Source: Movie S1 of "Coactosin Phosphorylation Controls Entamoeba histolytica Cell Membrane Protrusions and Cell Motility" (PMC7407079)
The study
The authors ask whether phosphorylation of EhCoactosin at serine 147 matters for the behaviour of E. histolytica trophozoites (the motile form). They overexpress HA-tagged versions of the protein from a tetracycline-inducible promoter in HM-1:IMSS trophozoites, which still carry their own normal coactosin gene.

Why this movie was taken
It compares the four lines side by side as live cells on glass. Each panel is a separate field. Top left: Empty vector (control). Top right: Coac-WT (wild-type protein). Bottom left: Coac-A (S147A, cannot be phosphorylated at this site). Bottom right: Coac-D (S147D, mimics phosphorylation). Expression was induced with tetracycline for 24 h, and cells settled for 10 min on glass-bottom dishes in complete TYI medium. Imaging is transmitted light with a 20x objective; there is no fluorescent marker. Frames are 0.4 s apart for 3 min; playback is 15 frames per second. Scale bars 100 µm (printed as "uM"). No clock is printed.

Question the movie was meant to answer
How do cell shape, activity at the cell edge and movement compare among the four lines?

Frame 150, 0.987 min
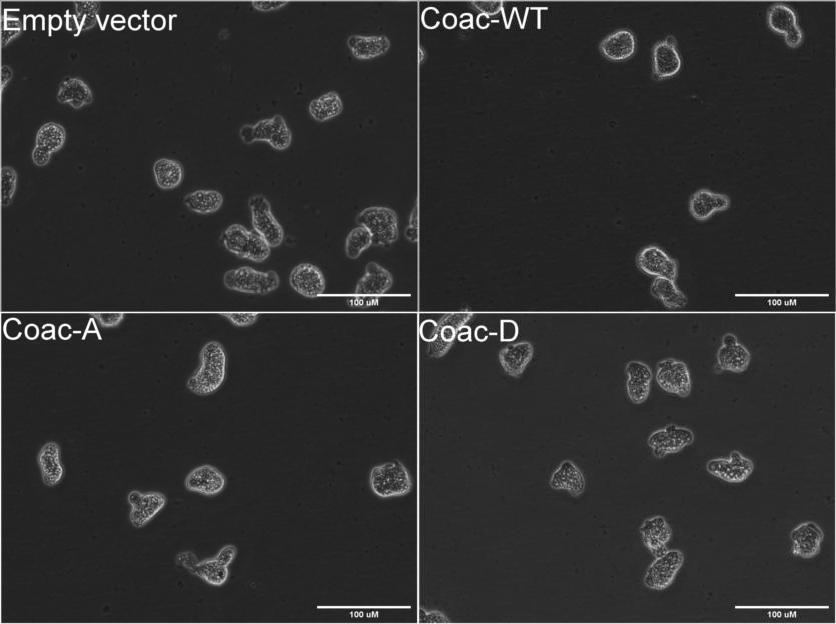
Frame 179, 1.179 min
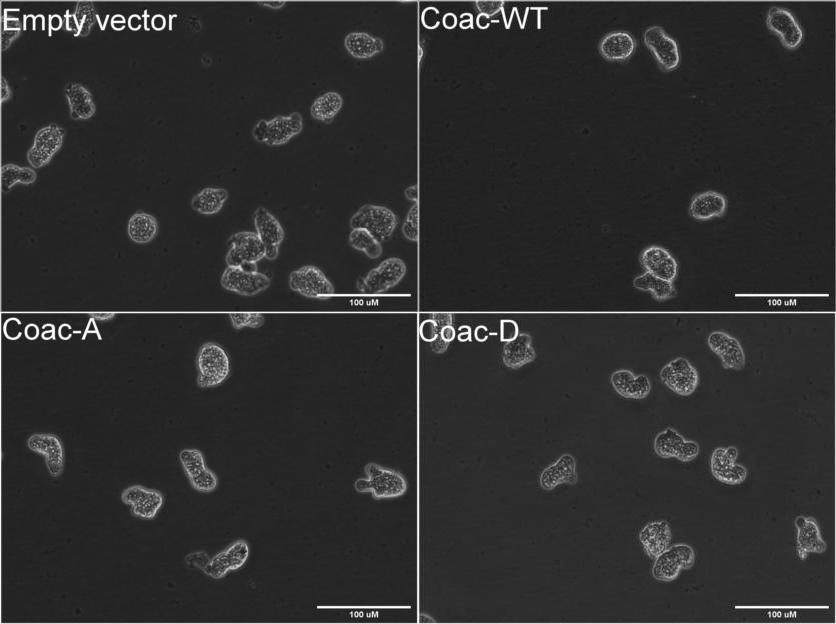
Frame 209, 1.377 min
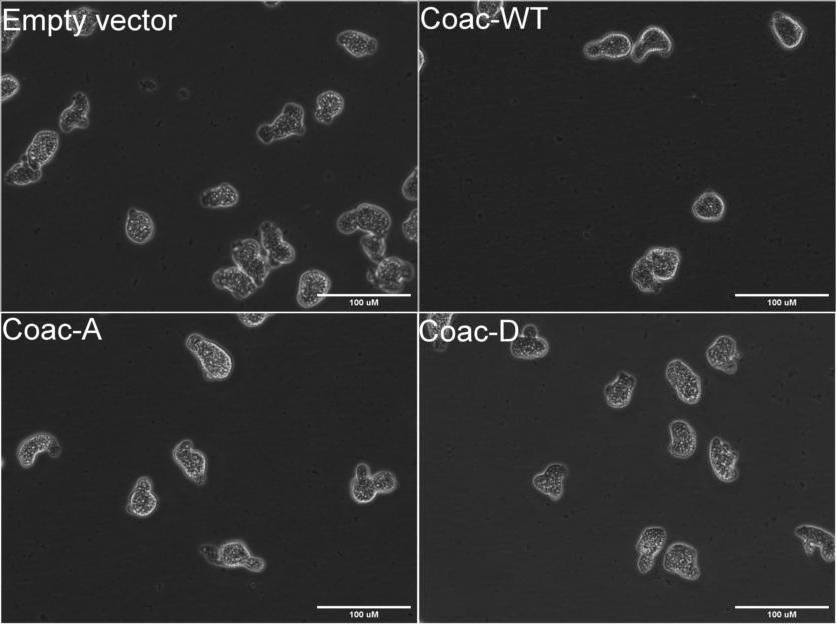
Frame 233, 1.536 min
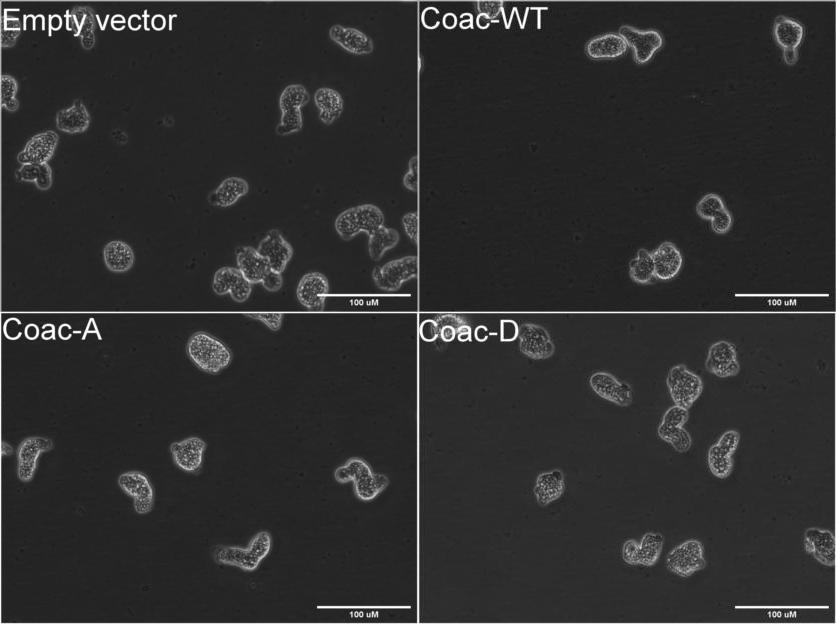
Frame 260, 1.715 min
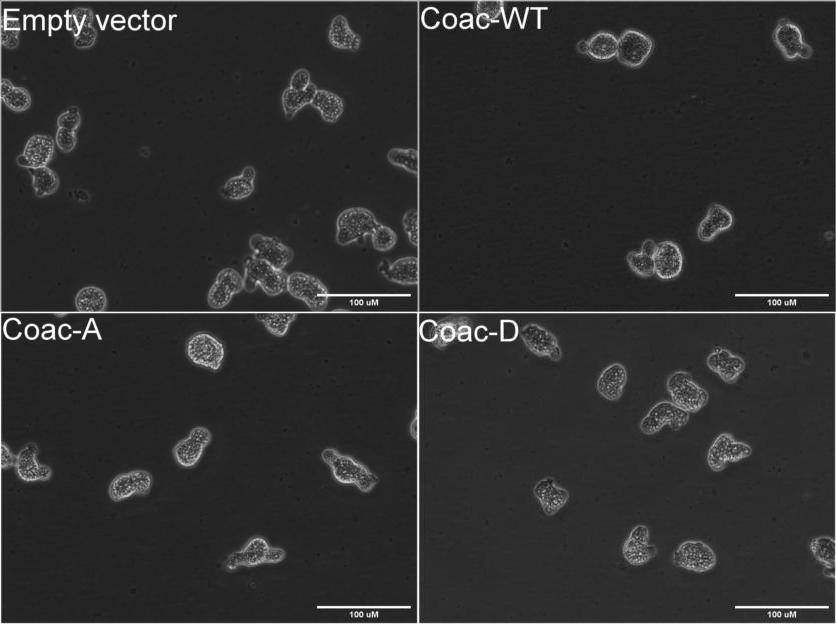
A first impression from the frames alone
A motile trophozoite appears to travel about halfway round a quiet partner without letting go. Seen: after contact near 0.88 min the lobed cell lies below the rounder one. It lies to the side by about 1.4-1.8 min, above and to that side by about 2.1 min, and directly above by 2.5-3.0 min. The notes report lasting adhesion but not this change of position. Inference: the contact may slide or be renewed as the mover blebs, so adhesion captures the mover without stopping it, while the partner hardly protrudes. Surface-following of this kind would matter for how amoebae explore or aggregate. Caveat: near 1.29 min the two outlines overlap into one mass, so an identity swap there could mimic part of the path.

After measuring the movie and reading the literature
Moving amoeba skirts a resting one, then detaches
In one pair, a crawling Entamoeba moved about 200 degrees around a nearly resting neighbour in two minutes, but the two appeared to part for about nine seconds and touch again, and only one other of five measured contacts showed a similarly large sweep.

Two tests count against the finding as titled. First, the cells do not visibly stay joined: for about nine seconds (frames 362-386) a dark strip parts them, and Movie S2, showing the same pair larger, shows the rims apart and then a new protrusion touching again. Halos overlap, so a thin tether cannot be excluded. Second, the large excursion is not general: of five contacts measured in Movie S1, two sweep more than 100 degrees and one more than 180. Two more could not be tracked.

What is seen is solid for the one named pair. The lobed Coac-WT cell moves 206 degrees round the rounder cell, nearly monotonically, about 177 of them before the visible gap. It is mainly the mover that travels, about 114 pixels against 21 for the quiet cell. The cells remain distinguishable through the overlap, and the quiet cell's granules do not turn with the orbit, by a test that responds when that rotation is added. Swap and rigid rotation are therefore set aside.

Could a freely turning cell do this by chance? I placed virtual partners beside free cells. The pair's best 100- and 150-frame sweeps were matched somewhere by 5 of 34 and 6 of 24 free tracks. The longer sweeps were rare: 1 of 1,999 placements at 210 frames, none of 618 at 300. Only seven or eight tracks were that long, most slow; placements are correlated and the pair was picked after the fact. The null neither proves nor excludes guidance.

The best-supported reading is protrusion-by-protrusion crawling past a nearly resting neighbour with renewed contacts (about 0.7). Contact guidance by the neighbour's surface remains open (about 0.23). Adhesion, lectins and any cue are untested. One Empty vector pair sweeps about 146 degrees, an approximate value, so a large sweep does not require overexpression; differences between lines cannot be judged from these counts.

The source paper does not report it: cells touching others were excluded from analysis, and Figures 5, 6 and 7 concern isolated cells, Matrigel tracks, host-cell adherence and phagocytosis. The nearest paper opened is Dictyostelium contact following locomotion (PMC7213982), where both partners migrate. What is left as new is one measured excursion of more than 180 degrees around a resting E. histolytica, interrupted by a break: a small case of a known kind. The decisive test is many unselected collisions, with two dyes and galactose.

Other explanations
1. Contact-guided surface following: adhesion or a local cue biases protrusions along the partner. For: -206 deg nearly monotonic, second case -146 deg, long sweeps rare in the null, re-contact. Against: 3 of 5 contacts small, short sweeps within free turning, contact visibly broken, pair chosen after the fact. About 0.23. Needed and not possible here: many unselected collisions, a null with physical exclusion, lectin block, dyes.
2. Rigid rotation or flow. Against: granule test with injected control, static background. About 0.02.
3. Identity swap. Against: a check. About 0.01.
4. Coac-WT overexpression as cause. One Empty vector pair sweeps about 146 deg, so a large sweep does not require it; with one case per line an influence on size is untestable. About 0.04.
5. Unseen tether during the gap: not excluded; modifies the main reading and rival 1.

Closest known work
Nearest opened: PMC7213982 (passages), Dictyostelium contact following locomotion; half of collisions keep contact >300 s, mostly tail-following, some side by side. Same: migration organised by contact after collision. Differs: both cells migrate; no circling of a resting cell in the passages read.
PMC3212573 (passages): adhering pseudopods help amoebae bypass obstacles, possibly other cells. Differs: Dictyostelium, resistance tested under agar.
PMC13598255 (passages): Naegleria probe channels until they enter, Dictyostelium often disengage. Differs: channels, not cells.
Not opened (search openings only): PMC6562445, midwife neighbours in Dictyostelium division; PMC6117912 and PMC3071361, E. histolytica protrusions and uropods.
Left as new: one measured >180-degree excursion of an E. histolytica trophozoite round a resting one, with a break. Six searches returned no such report, which is weak evidence of absence.

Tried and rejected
First watershed gave the quiet cell's interior only and put its rim with the mover; corrected by dilating the quiet mask 5 px. One-degree, one-frame rotation estimates were too coarse; replaced by sub-degree longer lags with an injected-rotation control. Pair tracker failed with NaN; in the rerun the Empty vector left quiet-cell mask collapses after about frame 394, so -146 is approximate. Two extra contacts failed tracking and were dropped. S2 gap-width runs were uninformative. The free-turning null uses correlated placements, no physical exclusion, one track that is implausibly fast for a cell (1.74 px/frame, 159 frames; probably floating debris), and few long tracks. Swap, rigid rotation, drift and duplicates rejected.

